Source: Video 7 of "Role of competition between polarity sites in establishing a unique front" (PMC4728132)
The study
The authors image living budding yeast (Saccharomyces cerevisiae) to ask how a cell sets up its front, the patch of cortex where Cdc42 and its partners gather before a bud grows. They alter how fast these proteins exchange between membrane and cell interior.

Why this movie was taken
It follows two strains built to slow that exchange. Left (label rdi1): a cell lacking Rdi1, the protein that extracts Cdc42 from membranes, carrying Bem1-GFP. Right (label BEM1-CAAX): a cell whose only Bem1 is Bem1-GFP-CAAX, fused to a lipid-anchored membrane-binding tail. Both are diploid and lack Rsr1, which normally biases the site of polarization. Bem1 is a scaffold protein used to mark polarity sites; it also gathers at the cytokinesis site (mother-bud neck). Single GFP channel in inverted grey: darker means more signal. Cells were arrested in hydroxyurea, released, and filmed by spinning-disk confocal at 30°C. Clock in h:min:s, 00:00:00 to 00:29:15; 40 frames, so about 45 s apart. No scale bar.

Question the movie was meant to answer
Where does Bem1 signal appear in each cell over time, and what growth, if any, follows there?

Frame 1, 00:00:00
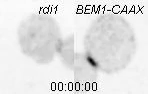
A budding yeast cell chooses its front by concentrating GTP-bound Cdc42 in one cortical patch, which directs actin and secretion to build the bud. Bem1 helps make that patch self-reinforcing: it links active Cdc42 to its activator, Cdc24, so more Cdc42 is activated nearby. Clusters that start together normally compete for shared cytoplasmic components, usually leaving one winner. That competition depends on exchange between membrane and cytoplasm, which each strain slows differently: without Rdi1, Cdc42 leaves membranes mainly by slower routes such as vesicle traffic, while the CAAX tail holds Bem1 itself on membranes. Without Rsr1, the site is not set by the usual landmarks, so the test is whether clusters still resolve to one, or persist and perhaps each make a bud.

Both cells appear to be finishing the previous division. In the BEM1-CAAX cell, Bem1 forms an intense bar across the junction with its partner, as expected at a cytokinesis site; the rdi1 cell has only a weak band at its junction, so its division may be at a different stage. Tethered Bem1 also faintly outlines the BEM1-CAAX cell, with a slightly denser spot on the cortex away from the neck, too weak to call a polarity site. Neither cell shows a clear new front or bud.

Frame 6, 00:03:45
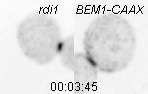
The two cells are at different points of the same exit from division, as suspected earlier. In the rdi1 cell, Bem1 builds up at the neck: the faint band strengthens slowly until about 2:15, then is a dense, compact bar by 3:00 and stays so. Losing Rdi1 therefore does not stop this cell from loading Bem1 at its cytokinesis site, probably from the cytoplasmic pool. No cluster appears elsewhere on its cortex.

The BEM1-CAAX cell is further along. Its neck bar weakens after 0:45, while Bem1 begins to gather on the large cell's cortex on both sides of the neck: a diffuse, patchy zone along one flank from about 2:15, then a fainter stretch on the other by 3:00–3:45. These may be early polarity clusters, with active Cdc42 recruiting tethered Bem1 as G1 begins; Bem1 spreading sideways from the neck in the membrane could also contribute. They are still broad and weak, and neither cell has a bud.

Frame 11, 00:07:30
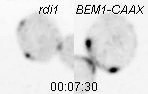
Both cells now polarize at two sites each, so neither has resolved to a single front.

In the BEM1-CAAX cell, the two weak flank zones become true polarity clusters. They are elongated stretches at 6:00; then the zone that appeared second condenses sharply by 6:45, and the one that appeared first catches up by 7:30. Broad patches sharpening within a minute or two fits positive feedback, with active Cdc42 and tethered Bem1 recruiting more of each other. Both clusters gain, so neither is visibly starving the other. They intensify away from the neck, which weakens simple spreading from it as the explanation. The neck signal thins and splits into two layers, probably the separated membranes of the two cells, and the partner's layer extends along its own cortex.

The rdi1 cell unloads Bem1 from its neck from 4:30, while two faint zones appear opposite by 5:15. They waver until one becomes compact at 7:30; the other stays weaker and broader, yet it too is gaining. The two sites therefore differ in how fast they build, with no sign that one is draining the other. No bud is visible.

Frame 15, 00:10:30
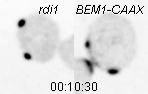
The rdi1 cell now builds two strong fronts. The weaker cluster gains so fast that it matches the first by 8:15 and is the larger by 9:00, and both remain dense and compact at 10:30. Bem1 fades from the neck by about 9:45 as they grow; freed scaffold may help supply both, though the cytoplasmic pool could suffice. Without Rdi1, Cdc42 probably leaves each patch too slowly for one to drain the other quickly.

In the BEM1-CAAX cell the clusters begin to diverge. The cluster that condensed second, on the flank where Bem1 first gathered, shrinks from about 9:00 and has lost roughly half its signal by 10:30, while its rival broadens by 8:15 and then holds. A head start in appearing therefore did not make the larger front. This may be slow competition, but negative feedback or a fluctuation could also shrink one cluster, and the rival's core is too saturated to show a matching gain. The partner's Bem1 layer condenses beside the old division site, perhaps as its own polarity zone. No bud is clear yet.

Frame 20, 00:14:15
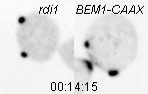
Both cells keep two fronts, so competition, if it is acting, has not removed a cluster in nearly four minutes. In the rdi1 cell, both clusters shrink at about the same time, around 12:00, so neither is simply gaining what the other loses. Later one partly recovers by 14:15 while its partner stays smaller. A shared dip could reflect negative feedback lowering Bem1 at each site, as described in other yeast work, though a focus change could contribute. Both clusters also shift the same way around the cortex, which fits slight cell rotation at least as well as wandering.

In the BEM1-CAAX cell, the smaller cluster stops shrinking and persists, which weakens the slow competition I suggested. The larger one moves slightly outward and curves into a cap from about 12:45, perhaps the first push of a bud, but no distinct bud body is visible. In the partner, Bem1 concentrates further into a compact zone beside the old division site, strengthening the case for its own polarity site.

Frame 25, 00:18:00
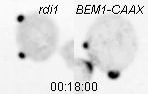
The fronts are now starting to drive growth, most clearly in the BEM1-CAAX cell. Its larger Bem1 cap bulges outward and deepens into a cup from about 16:30, with a paler notch facing the mother by 17:15. That is what Bem1 lining the membrane of a small emerging bud would look like, supporting the first push suggested earlier; active Cdc42 there is probably directing actin cables and secretion. The smaller cluster rounds up and persists, moving only slightly outward, so a second bud there is unproven. The partner's zone stays beside the old division site.

In the rdi1 cell, both compact clusters move outward from the cell body and farther apart. Rotation would carry them the same way around the cortex, so it cannot account for this separation; two tiny buds are probably starting, each with Bem1 at its tip, though no bud outlines are resolved. Neither cluster has been eliminated, so competition has probably been too slow to leave one winner before growth starts.

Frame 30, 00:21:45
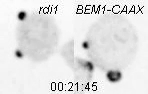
The larger BEM1-CAAX front is now clearly a growing bud. Its Bem1 cup widens and deepens steadily around a paler interior, becoming an almost closed ring by 21:45, as expected if tethered Bem1 lines the membrane of an expanding bud filled with weakly labelled cytoplasm. Secretion directed by active Cdc42 is probably supplying that new membrane and wall. The mother's body, steady until about 13:30, has meanwhile lost roughly a quarter of its faint signal, whereas the rdi1 cell's has not dimmed. Tethered Bem1 may be moving from the mother into the bud, though bleaching in that cell is not excluded. The smaller cluster remains compact and barely moves outward in this interval: it has survived beside a growing bud, but any growth there is very slow. In the partner, the zone beside the old division site weakens, leaving a shorter dense patch with a fainter extension along its cortex.

In the rdi1 cell, both clusters move farther from the cell centre, supporting two emerging buds, although a shared shift around the cortex suggests some rotation too. They become unequal: one enlarges, while the other narrows and, at 21:45, dims. That could be late competition, unequal growth or a focus change; one dim frame cannot tell.

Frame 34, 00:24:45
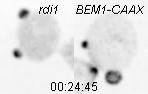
The larger BEM1-CAAX bud keeps expanding, and its tethered Bem1 spreads around the whole bud membrane instead of staying at the tip. The rim widens, pales and looks fairly even by 24:45. Since 21:45 the bud's total Bem1 has risen by about a tenth while its outline grew by more than a quarter, so dilution over new membrane accounts for the paling; growth may also be becoming less tip-focused. The smaller cluster stays compact and dense and creeps only slightly outward, so the growing bud has neither drained it nor been joined by a clear second bud. In the partner, Bem1 draws in from a bent band to a dense patch by 24:00, as in a refocusing polarity site. The patch also jumps toward the neighbour's bud between 23:15 and 24:00, but the partner's edge moves with it, so this is probably the cell shifting as the old junction loosens rather than the front travelling along the cortex.

In the rdi1 cell, both clusters move farther out and apart, strengthening the case for two buds. The larger becomes cap-like by 23:15, then broadens and pales, as expected over an enlarging bud. The smaller recovers at 22:30, dims at 24:00 and recovers again, which argues against late competition eliminating it.

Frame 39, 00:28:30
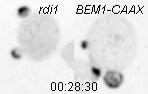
The rdi1 cell is now clearly growing two buds, so neither front won before growth began. The larger bud expands outward with Bem1 in a dense cap over its far side and a paler body toward the mother. The smaller bud's Bem1 fades from 26:15 to 27:45, revealing a rounded bud, then returns by 28:30 as a crescent along its outer edge. This dip and recovery again argues against elimination; Bem1 turnover, reorientation of polarity or focus could cause it.

In the BEM1-CAAX cell, the bud keeps enlarging while its Bem1 rim pales and becomes less distinct from a mottled interior. Tethered Bem1 is probably spreading over new membrane, with the mottling from membrane above and below focus or internal membranes. The smaller cluster dims modestly but stays compact, still without a resolved bud. The partner's patch moves outward and arches around a paler notch by 27:45, perhaps starting a bud, before looking compact again.

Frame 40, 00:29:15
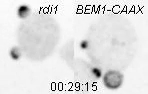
Both strains end the movie without having resolved to one front, and the outcome differs in how far each front has grown. The rdi1 cell carries two buds, each with Bem1 concentrated on its outer side and a paler body toward the mother; the smaller bud's crescent persists, so its earlier fading was not elimination. Slow Cdc42 release probably let both fronts last until growth began.

The BEM1-CAAX cell has one large bud, whose mottled interior evens out within 45 s and leaves a clearer rim. Such a quick change favours a focus shift or moving internal membranes over lasting reorganisation of Bem1. Its smaller cluster is rounder, with a dense outer core and a paler side toward the mother. Since about 13:30 that cluster's outer edge has crept outward by about 7% of the mother's width, against some 23% for the large bud's tip, while the mother's flank beside it stayed put. Slow growth of a tiny bud is therefore likely, although no outline is resolved. The partner's patch again bends around a shallow notch, in two dense lobes, modestly strengthening the case for a starting bud there.

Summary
A budding yeast cell makes its front by positive feedback: active Cdc42 recruits Bem1, and Bem1 brings the activator Cdc24. Clusters usually compete through exchange with the cytoplasm until one wins. Here both strains finish division with Bem1 at the neck: the BEM1-CAAX cell from the start, the rdi1 cell mainly from 3:00 to 4:30. Each main cell then builds two clusters. In BEM1-CAAX they appear at 2:15–3:45 and are sharp by 7:30. In rdi1 they appear at 5:15 and are equally strong by 8:15. Intensities fluctuate, but no cluster in either main cell is eliminated. Growth becomes recognisable around 16:30–18:00. The rdi1 cell forms two buds, with Bem1 still capping their outer sides at 29:15. The BEM1-CAAX cell grows one large bud, whose membrane becomes lined by Bem1, while the mother's own faint signal drops by about a third after 13:30, perhaps through transfer to the bud or bleaching. Its smaller cluster persists and creeps outward slowly. Slow exchange probably delayed competition until growth had started.

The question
Bem1 appears first at the neck, then at two cortical sites in each main cell: on the side away from the neck in rdi1, and flanking the neck in BEM1-CAAX. In rdi1, both sites grow buds, suggested at 18:00 and clear by 28:30–29:15. In BEM1-CAAX, one site grows a definite bud (cup at 17:15, near-closed ring at 21:45); the other lasts to 29:15 as a probable tiny, slow bud. The partner also polarizes beside the old division site and may be starting a bud. In the paper's Videos 1, 3 and 4, which lack these slowing changes as far as their captions say, two clusters become one within about 1.5–3 min, against more than 20 min of coexistence here. Two fronts are not inevitable without Rdi1: in Video 6, four clusters in an rdi1 cell fall to one over roughly 8 min. The movie answers clearly for rdi1 and partly for BEM1-CAAX; with one cell per strain, it supports but cannot prove that slowed exchange is the cause.

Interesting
First, the smaller BEM1-CAAX cluster stays dense for about 20 minutes, yet its edge advances less than a third as far as the large bud's tip. It may hold Bem1 but too little active Cdc42, actin or secretion. I am confident it persists and lags, unsure why; image a Cdc42-GTP reporter, actin cables and exocyst together, for longer.

Second, Bem1 caps the rdi1 buds but spreads around the BEM1-CAAX bud. The tether may let Bem1 stay on membrane outside the Cdc42 zone. Untethered Bem1 also caps the small bud in Video 3, and several tethered buds in Video 5 are lined all round, which favours the tether; bud size and stage remain alternatives. The difference is clear, the cause moderately likely; compare size-matched buds, measure FRAP (untethered cortical Bem1 recovers with a half-time near 9 s [PMC7409549]) and add a Cdc42-GTP reporter.

Third, the BEM1-CAAX partner polarizes beside its old division site. The tether need not be the reason, because in Video 1 a pair with Bem1-GFP and no stated tether also polarizes in both cells next to their junction. Bem1 left by cytokinesis may seed the new front, or this may be chance; my confidence is low. Map site positions in many rsr1 cells with and without the tether, and photoconvert neck Bem1 to see whether it enters the new patch.

